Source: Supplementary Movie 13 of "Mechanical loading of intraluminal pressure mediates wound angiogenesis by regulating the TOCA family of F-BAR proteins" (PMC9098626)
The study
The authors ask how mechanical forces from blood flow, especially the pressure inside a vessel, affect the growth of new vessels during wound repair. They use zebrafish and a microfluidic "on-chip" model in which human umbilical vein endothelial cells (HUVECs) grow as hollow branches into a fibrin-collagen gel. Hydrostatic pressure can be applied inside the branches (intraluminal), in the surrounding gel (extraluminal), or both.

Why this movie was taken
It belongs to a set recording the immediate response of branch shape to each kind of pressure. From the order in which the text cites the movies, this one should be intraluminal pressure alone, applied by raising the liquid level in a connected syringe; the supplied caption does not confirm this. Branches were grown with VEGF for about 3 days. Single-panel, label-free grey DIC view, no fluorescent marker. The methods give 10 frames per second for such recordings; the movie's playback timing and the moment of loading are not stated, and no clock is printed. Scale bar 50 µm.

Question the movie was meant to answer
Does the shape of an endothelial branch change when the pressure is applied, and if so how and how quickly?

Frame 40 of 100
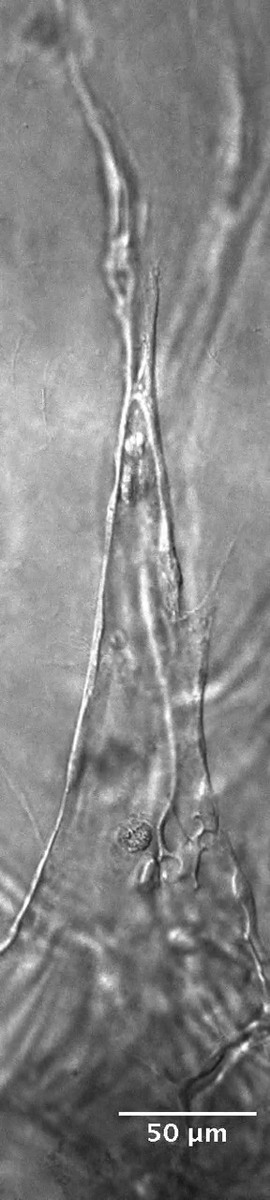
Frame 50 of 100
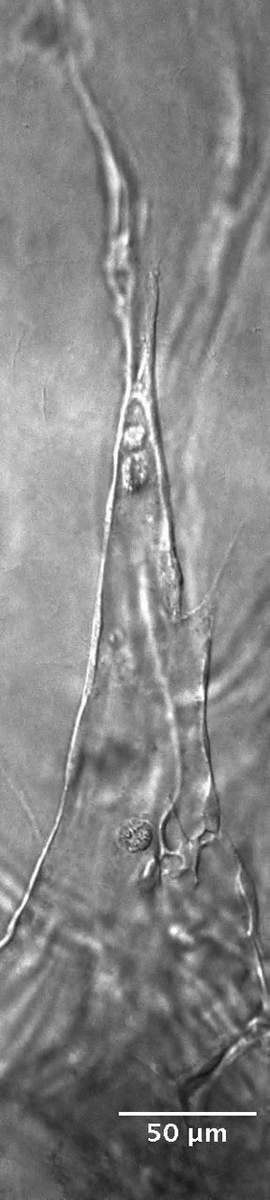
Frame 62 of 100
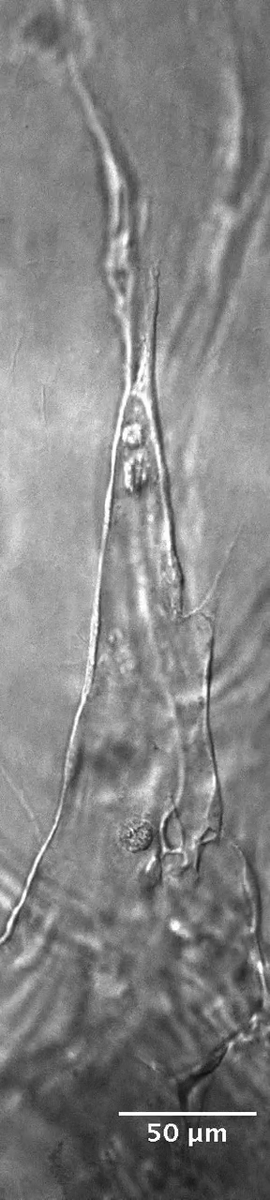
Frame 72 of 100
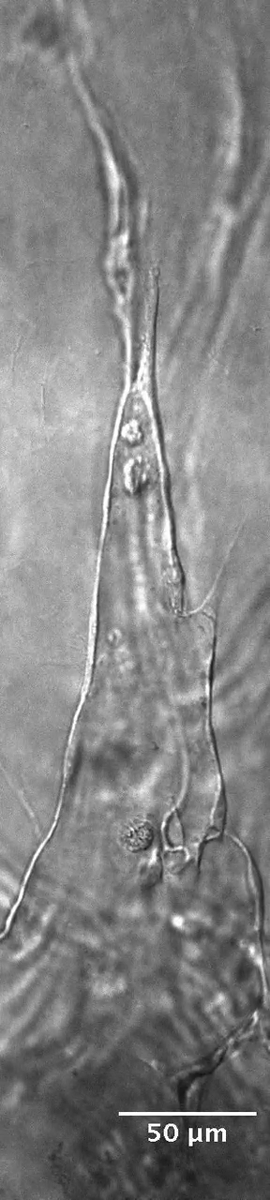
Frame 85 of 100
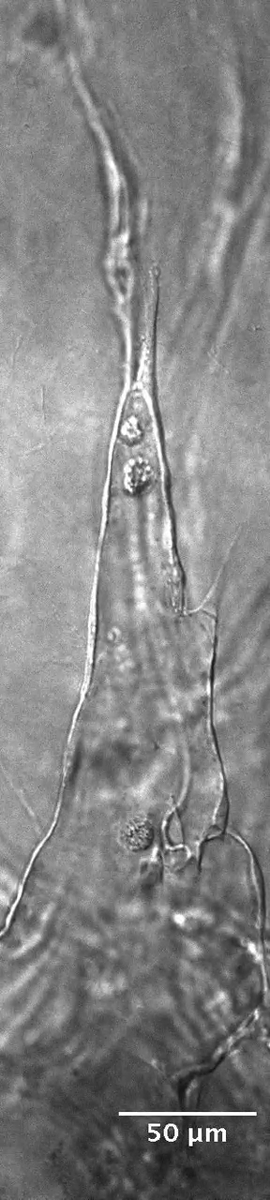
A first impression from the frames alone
The narrow apical lumen widens proportionally more than the broad base. The earlier measurements give about 30% widening just behind the apex (about 17 to 22 µm) against about 17-20% through the basal half, although the base moves further in micrometres. In a free-standing tube of even wall, tension scales with radius (Laplace), so the base should strain most. In a uniform gel that carries the load, strain should be similar everywhere. The excess at the tip is therefore unexplained. I infer a softer or thinner tip wall, gel already degraded or pre-stretched by the tip cells, or a wedge opening between the tip processes. If real, pressure would strain the cells that lead growth most.

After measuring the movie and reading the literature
Pressure opens one sprout's narrow tip proportionally more
In the one lab-grown vessel sprout filmed while pressure was applied inside it, the narrow tip widened by about a third and wider parts by about a sixth, mostly because its walls moved apart by a similar few micrometres from a smaller starting width; whether other sprouts do this could not be tested.

What could not be tested comes first. Only one of one branch under acute inside pressure was available, and there are no 3D sections, replicates or stiffness data. The finding is therefore about this branch, and its cause is inferred.

In that branch the narrow end does widen proportionally more. Tracking both walls through all 100 frames, outer width just behind the apex rises 30-35%, falls to 14% about 75 µm back, and is 17-20% at the lower end measured. Between inner wall ridges the apical increase exceeds 50%. Tracking noise is a fraction of a pixel against 10-13 pixels of movement; drift and forward sliding of the taper are too small. The reader's figures are about right, but the profile is U-shaped.

What it means is less striking. From about 9 to 75 µm behind the apex the walls separate by a similar 4.3 µm whatever the starting width (22 of 22 rows, correlation -0.20), and a constant displacement fits better than proportional or Laplace-like widening. The percentage is high at the tip mainly because the tip starts narrow. A pointed pressurised cleft would be expected to behave this way without a soft tip, though I did not model it.

Some measurements go against that reading. Displacement peaks about 20% higher at rows 440-470 than in the mid-branch, which fits slack or compliance there. Two trapped cells sit in that region; walls hug them before loading and stand clear afterwards, so re-inflation of a slack lumen is a serious rival. At the base, displacement doubles as the right wall unfolds.

Other movies neither repeat nor refute it. Under outside pressure another branch narrows least at its apex (3-5%, stalk 7-13%); adding inside pressure changes widths about 1%; release gives 1-4%, slightly more near the tip but within resolution. The method returns essentially zero before loading.

The paper's figure of this branch reports only expansion (Supplementary Fig. 7b). It already shows the related biology: pressurised vessels wider within 5-10 µm of the leading edge, rounded tips (Fig. 3), and a tendency of lumen-forming tip cells to stretch (Supplementary Fig. 7g). It does not plot acute strain against position, and my searches found no such plot elsewhere.

Verdict: real in one branch, mostly accounted for by geometry, extending what the authors report. Greater strain of the tip cells themselves is untested here.

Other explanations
1. Tip lumen slack or partly collapsed around two trapped cells, then re-inflated. For: the largest widening, in strain and micrometres, lies at rows 430-470, overlapping the trapped cells (about rows 435-505); walls hug them before and stand clear after, the cells looking unchanged in size (by eye). Against: one example, no 3D section. 22%; may add to the best explanation.
2. Softer or thinner tip wall, or gel weakened by tip cells. For: strain excess is real, and the small absolute peak at rows 440-470 fits it; movie 16 leans weakly this way, within resolution. Against: no stiffness data; in movie 14 the apex deforms least, although that is another branch, loaded from outside. 11%.
3. Measurement artefact. Drift and axial sliding are excluded as main cause; change of focus or section shape in a single DIC plane is not. 7%.
The reader's Laplace and uniform-strain expectations apply to cylinders; departure from them in a cone is not by itself unexplained.

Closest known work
Nearest: PMC9098626 (source, opened). Same branch and load; already shows widening close to the leading edge in pressurised vessels and tip-cell stretch. Left as new: only the acute width-against-position profile in this one branch, and its near-constant wall displacement.
PMC8044977 (opened, passages): stalk cells compact and degrade matrix to widen sprouts; no acute pressure strain.
PMC11841990 (opened, passages): hydrostatic pressure within zebrafish tip cells from water entry; not luminal inflation.
PMC9944300 (opened, passages): inverse-bleb model, cites Gebala 2016 on lumen opening by blood flow; no sprout strain profile.
PMC9741423 (opened, passages): HUVEC tubes on chip; not acute pressure.
PMC11297954, PMC8896883, PMC6946139 (search results only, not opened): hydrostatic pressure effects on endothelium, and matrix displacement around sprouts.

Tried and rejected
Drift and axial sliding of a tapered shape: too small. Delayed opening from a debris plug: timing similar along the branch, only the very apex slightly late. Laplace-type and proportional widening: poor fits over rows 420-600; not fitted over the whole branch, where a constant would also fail. Template matching of the basal right wall: failed. Movie 16 frame 1 against end: matches too poor to use. Movie 19: not an acute record.

